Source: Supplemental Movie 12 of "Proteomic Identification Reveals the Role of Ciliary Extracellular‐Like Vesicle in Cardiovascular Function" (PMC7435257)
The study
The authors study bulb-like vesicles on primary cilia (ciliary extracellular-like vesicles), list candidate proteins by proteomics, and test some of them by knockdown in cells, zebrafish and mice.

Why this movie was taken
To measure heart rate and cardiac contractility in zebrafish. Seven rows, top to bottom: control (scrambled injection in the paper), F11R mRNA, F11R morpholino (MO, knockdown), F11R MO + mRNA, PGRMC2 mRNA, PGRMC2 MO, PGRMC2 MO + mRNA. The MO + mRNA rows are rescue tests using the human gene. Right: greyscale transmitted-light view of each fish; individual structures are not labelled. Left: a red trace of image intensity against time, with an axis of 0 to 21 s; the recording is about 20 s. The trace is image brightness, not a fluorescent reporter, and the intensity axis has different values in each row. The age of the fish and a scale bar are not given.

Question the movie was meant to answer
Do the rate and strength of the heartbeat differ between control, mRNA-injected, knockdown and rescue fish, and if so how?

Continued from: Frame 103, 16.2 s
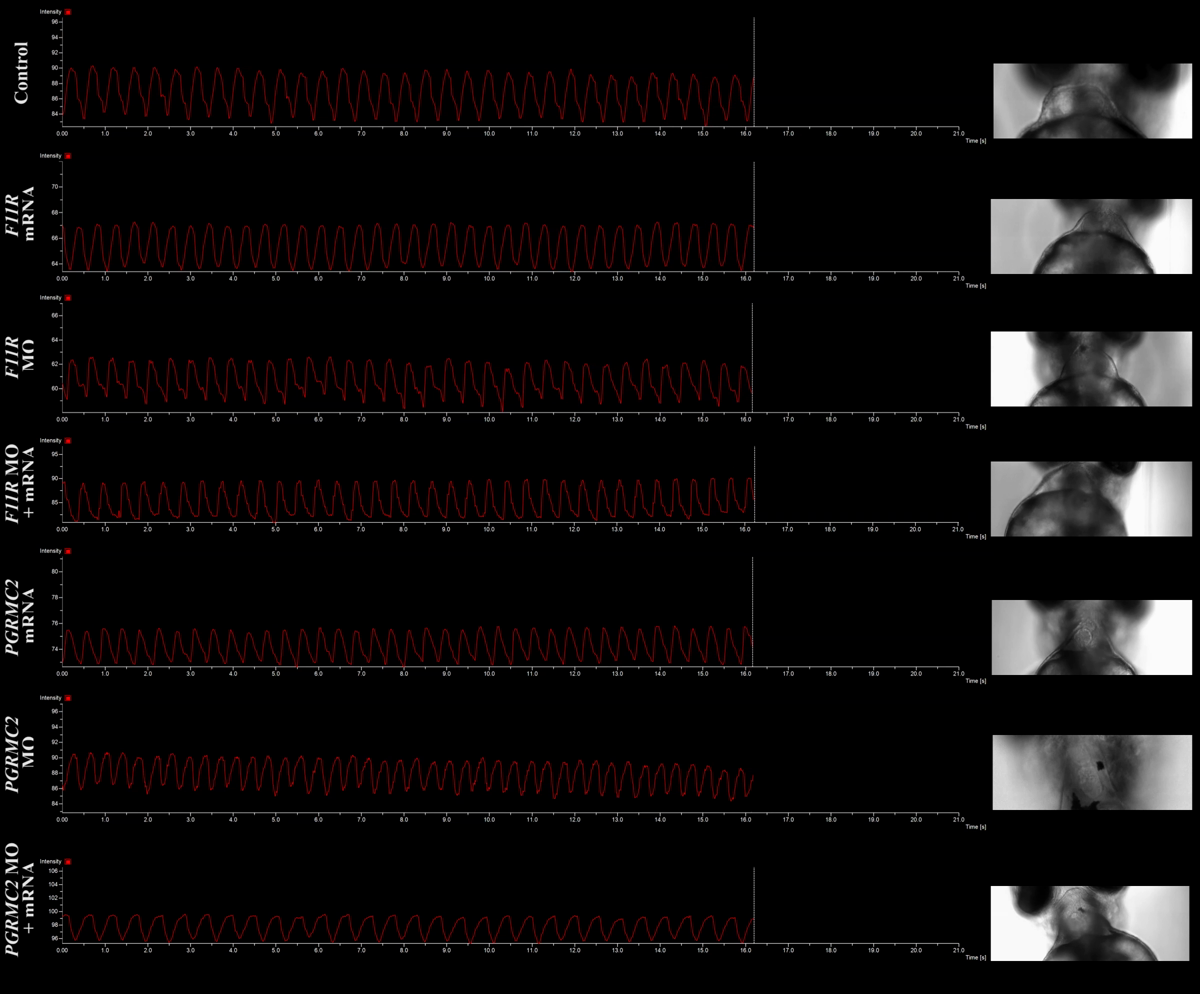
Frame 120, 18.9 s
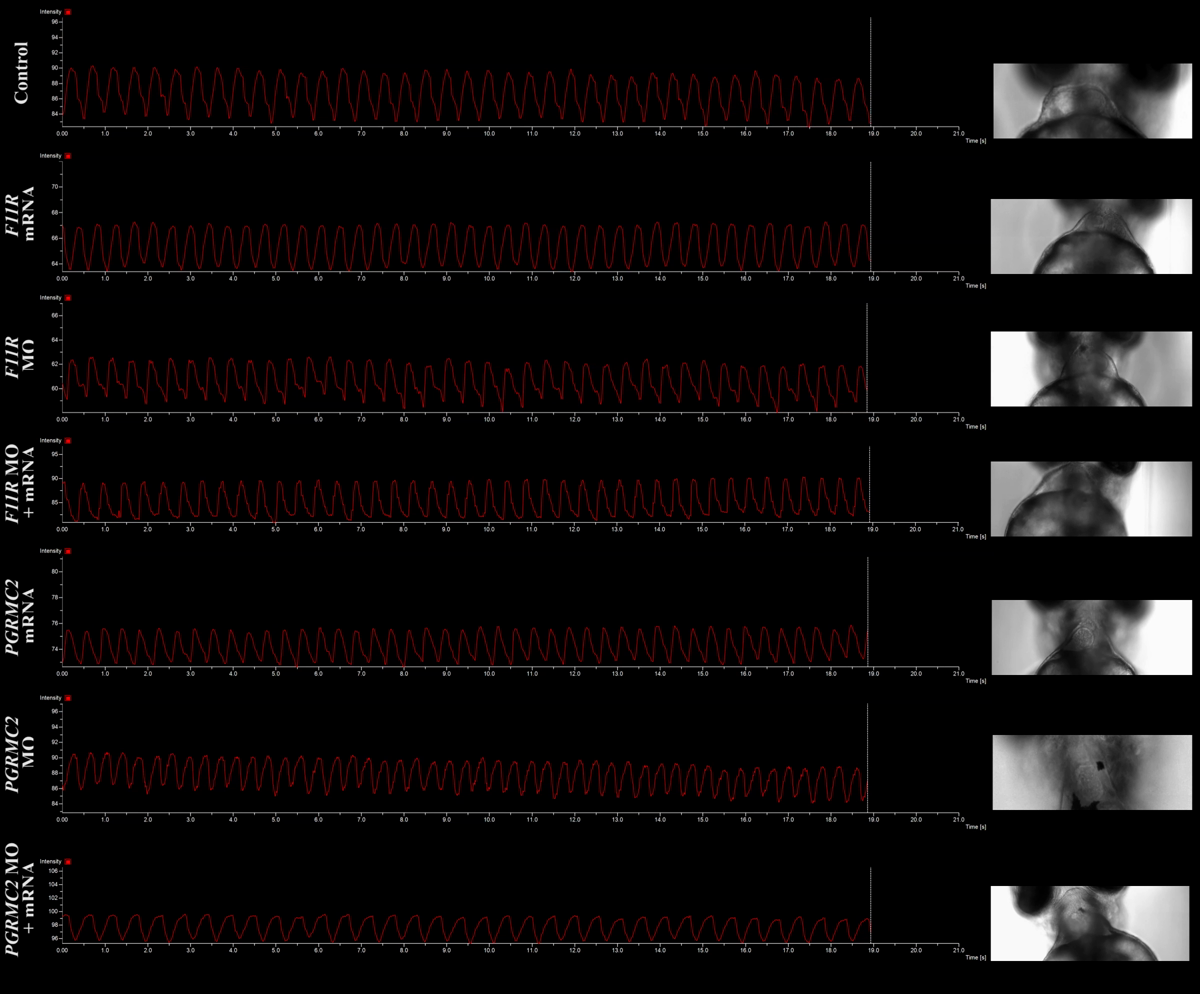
All seven hearts beat on through nearly 19 s with no pause or dropped beat. Excitation keeps reaching the muscle on every cycle, and the extremes stand: PGRMC2 knockdown is fastest and its rescue slowest. The F11R rescue has reached about 141 beats per minute, so it has moved away from the control rate rather than toward it. Rate is the firmer result here, although these remain single fish.

The PGRMC2 knockdown signal nearly stops sinking, with peaks near 88.5-89 units and troughs near 84-85. Its swing is still about 4 units, close to that at the start, which supports a shifted baseline rather than failing contraction. The control's peaks slip a little further, so such drift needs no knockdown.

The F11R knockdown keeps a shoulder, though often a softer one, and its troughs are uneven, reaching unusually low near 16.8 and 17.7 s with a shallower one between. Alternating contraction strength is conceivable, but the pattern is too brief to claim; small changes in filling or position could produce it. In the F11R rescue, the brief peaks and raised level persist.

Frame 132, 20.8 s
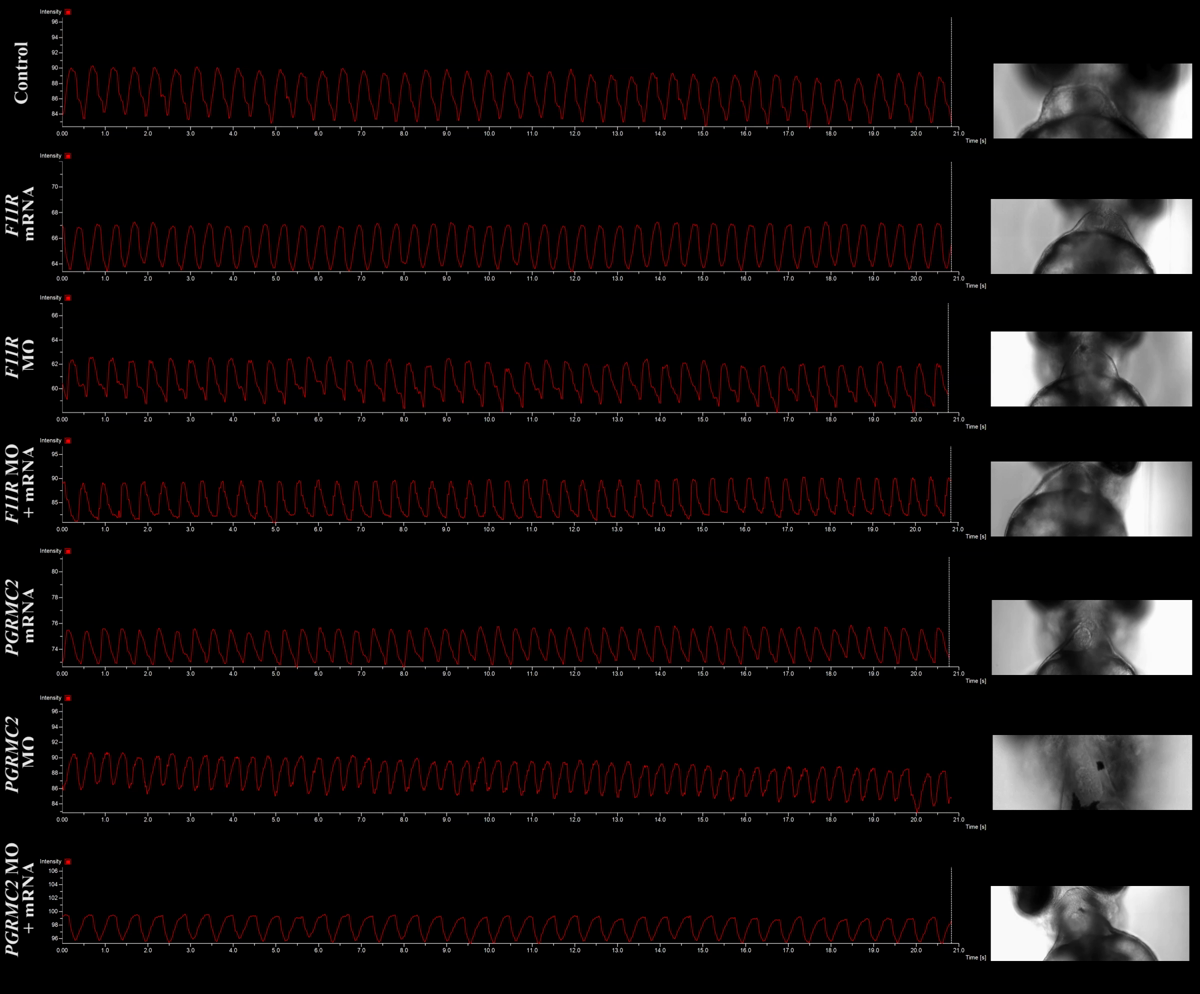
Six hearts finish the recording undisturbed, but the PGRMC2 knockdown shows its first clear irregularity. After the peak near 19.8 s its signal begins to fall on time, hesitates, then falls on to below 83 units near 20.0 s, under the usual 84-85. The next peak comes about 0.1 s late and slightly low, and the beats after it follow at normal spacing. One slower contraction or an altered filling cycle is conceivable, but a small body twitch or shift of the heart in the measured area is equally plausible. The fish view lags behind its trace and does not reach this moment, so it cannot decide. One altered cycle does not establish arrhythmia.

The control's peaks climb back above 89 units, so much of their slippage was reversible drift rather than weakening. The F11R knockdown keeps its even beat timing and variable trough depth, without a clear alternating pattern.

Across the whole recording, both knockdown hearts sustain pacemaking. Rate differs most between PGRMC2 knockdown, near 156 beats per minute, and its rescue, near 112, while the F11R rescue speeds up from about 128 to 141. Differences in contraction strength remain unresolved from brightness in single fish.

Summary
Pacemaker cells start each heartbeat in the zebrafish embryo or larva, and excitation spreads through atrial and then ventricular muscle. This order is known from other work; the traces do not separate the chambers, but in most fish views two neighbouring parts of the heart brighten and darken in turn, as atrium and ventricle would. Each trace oscillation is therefore probably one beat.

All seven hearts beat from the start of the traces to 20.8 s without a clear dropped beat, so neither knockdown abolished pacemaking or the muscle's response. Rates per minute averaged 124 in control, 130 in F11R knockdown, and 137 and 144 with F11R and PGRMC2 mRNA alone. The PGRMC2 knockdown ran near 156 and its rescue near 112. The F11R rescue quickened from about 128 to 141.

The F11R knockdown level wandered, notably at 8-8.6 and 10.4 s, while beats stayed evenly spaced. The PGRMC2 knockdown baseline sank while its swing largely held. Near 20 s it made one deep, drawn-out trough, and regular beating resumed. Control peaks and troughs also drifted, so small shifts need no knockdown.

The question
The movie answers this partly. For rate, PGRMC2 knockdown is fastest and its rescue slowest, below control. F11R knockdown is only slightly above control, and its rescue moves further from control. The 5.4 and 10.8 s frames already show the PGRMC2 difference, and 20.8 s confirms it. In the study's companion movie, Supplemental Movie 11, the row named PGRMC2 (probably knockdown) also beats near 154, against 129 in its control, but two other gene rows reach 156-158, so the faster beat is not peculiar to PGRMC2. Wild-type rate rises from 137 to 171 per minute between 48 and 72 h, and differs by about 20% over 27-28 °C [PMC13262856], so age or temperature could explain these gaps. The rates rest on the trace clock: six of the seven fish views run at a different speed from their traces, the control view at about half.

For strength, the answer is unresolved. Brightness swings about 6 units in control, 3.4 in F11R knockdown and 7.5 in its rescue, which fits weakened and restored motion. Yet F11R mRNA alone also swings 3.4 and PGRMC2 mRNA 2.6, and in the companion movie the F11R row swings no less than its control. PGRMC2 knockdown and rescue are similar, near 4. Because the chambers change brightness in opposite directions, swing depends on where the area is drawn.

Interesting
1. The F11R knockdown signal falls through a shoulder, clearest in the first 14 s. The control shows a smaller step, so the knockdown may exaggerate a normal feature, or simply be measured over a different mix of chambers. The rescue instead has brief peaks with long low phases. Confidence in the shapes is high, in the cause low. High-speed imaging of each chamber's walls, with calcium or voltage reporters, would separate these.

2. Neither rescue restores the control rate: PGRMC2 rescue beats more slowly than control although PGRMC2 mRNA alone beats faster, and F11R rescue speeds up by about a tenth during the recording. This could mean dose-sensitive pacemaker control, or simply developmental stage, warming, recovery from handling or fish-to-fish variation. Confidence in a gene effect is low. Stage-matched siblings at fixed temperature, an mRNA dose series and a genetic mutant would test it.

3. The deep trough near 20 s in PGRMC2 knockdown could be one slower cycle or a body twitch. This fish view shows an abrupt shift of a dark shape, probably an eye, so the fish can move, but it does not reach the moment of the trough. Confidence in arrhythmia is very low. Longer recordings of immobilised fish, tracking the heart and a non-cardiac reference together, would show whether it recurs.

